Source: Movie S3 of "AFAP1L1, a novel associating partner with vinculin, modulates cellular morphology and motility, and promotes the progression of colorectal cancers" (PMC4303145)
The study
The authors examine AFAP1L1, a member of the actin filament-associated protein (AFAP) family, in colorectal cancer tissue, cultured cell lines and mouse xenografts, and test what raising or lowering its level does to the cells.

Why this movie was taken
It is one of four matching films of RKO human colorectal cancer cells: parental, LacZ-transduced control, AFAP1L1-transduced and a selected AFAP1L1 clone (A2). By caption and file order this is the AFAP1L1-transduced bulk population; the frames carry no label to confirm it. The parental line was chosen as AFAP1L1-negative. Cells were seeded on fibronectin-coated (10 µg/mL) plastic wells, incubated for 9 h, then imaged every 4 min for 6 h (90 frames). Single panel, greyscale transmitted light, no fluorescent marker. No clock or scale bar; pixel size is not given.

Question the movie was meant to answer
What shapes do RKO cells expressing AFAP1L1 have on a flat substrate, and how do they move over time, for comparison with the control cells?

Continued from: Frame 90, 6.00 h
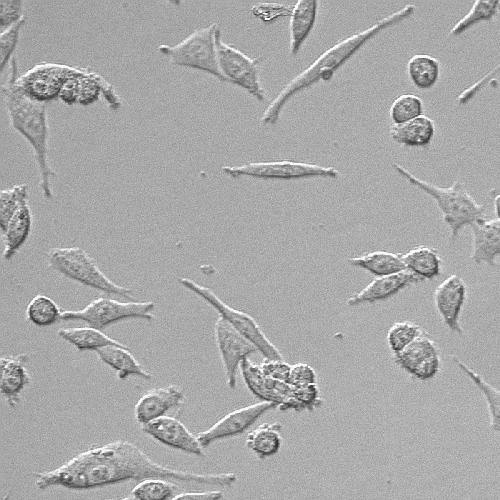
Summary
RKO cells on fibronectin change shape and position through competing forces: protrusion, adhesion, actomyosin contraction and cell–cell contact. None of these molecules is labelled, so their roles are inferred. At 0 h about 34 of some 40 cells were compact, in pairs or in a clump of about ten, with a few spindles and flat cells. Between 0.6 and 1.5 h the clump opened and split, and cells then repeatedly left, rejoined and exchanged partners. Many switched between rounded and elongated within minutes, but some states lasted: the central cell and the long spindle near the top stayed elongated for over three hours, and the sphere at upper right stayed round for about as long.

The upper-right spindle stalled at a neighbour and recoiled at about 2.6 and 3.0 h. It broke that contact by 3.84 h, freed its rear at about 4.65 h, then turned back onto the sphere by 5.46 h, spread there and left again by 6.00 h. The former long-process cell rounded by 3.71 h and divided by 4.04 h. Its daughters respread by 4.85 h, parted at about 5.2 h and touched again by 5.87 h. By 6 h more cells were spindle-shaped, triangular or flattened, but rounded cells and groups remained, a little under half of the population.

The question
The movie answers this partly. It shows the shapes clearly: rounded, spiky-edged cells, singly or grouped, alongside teardrops, long spindles, triangles and a few broad flat cells with ruffled edges. Comparing 0.00 h with 6.00 h shows the shift toward elongation. Movement is mostly protrusion, retraction and partner exchange with little net travel. The central cell, for example, moves less than two rounded-cell diameters in six hours and stays a spindle in nearly the same place at 3.44, 4.65 and 6.00 h. A few cells migrate directionally for a time, as the upper-right spindle does from 3.44 to 4.65 h.

Beside the parental and LacZ films the contrast is in rounding and cohesion. Most control cells are flat from the first frame; parental cells hold together in large patches, and LacZ cells in smaller groups and singles. The A2 clone resembles this film, with mostly rounded cells in loose, changing groups, which also fits this film's presumed identity. Free cell edges also retreat more over an hour in this film and A2 than in either control, by a rough outline measure that mixes edge retraction with cell movement. Spindles and elongated cells occur in the controls too, so elongation is not specific to AFAP1L1.

The movie cannot prove that AFAP1L1 causes any of this. Each population is one field at a different density, expression is not seen cell by cell, and the file carries no label.

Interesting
1. Elongation and travel can separate. The central spindle keeps both tips nearly fixed from 3.44 to 6.00 h. The long spindle near the top lengthens by more than half between about 3.5 and 4.9 h, then holds that length. Strong adhesions at both ends may balance traction. I am confident of the behaviour but not the cause. Paxillin imaging, traction force microscopy and myosin inhibition would test it.

2. Breaking neighbour contact and releasing the rear are separate steps, about 45 minutes apart in the upper-right spindle. Rear adhesion turnover may limit escape. The timing is clear, but in one cell. Tracking many cells with adhesion and junction markers, with and without Src or FAK inhibitors, would test this.

3. The upper-left group changes from a triangular cell with two rounded neighbours to an arched, smooth-edged mass containing several rounded profiles at 6.00 h. Cells may be sliding beneath a spread neighbour; engulfment or multinucleation is possible. My confidence is low because transmitted light cannot resolve overlap. Confocal imaging of mixed cells with differently labelled membranes and nuclei would distinguish these.

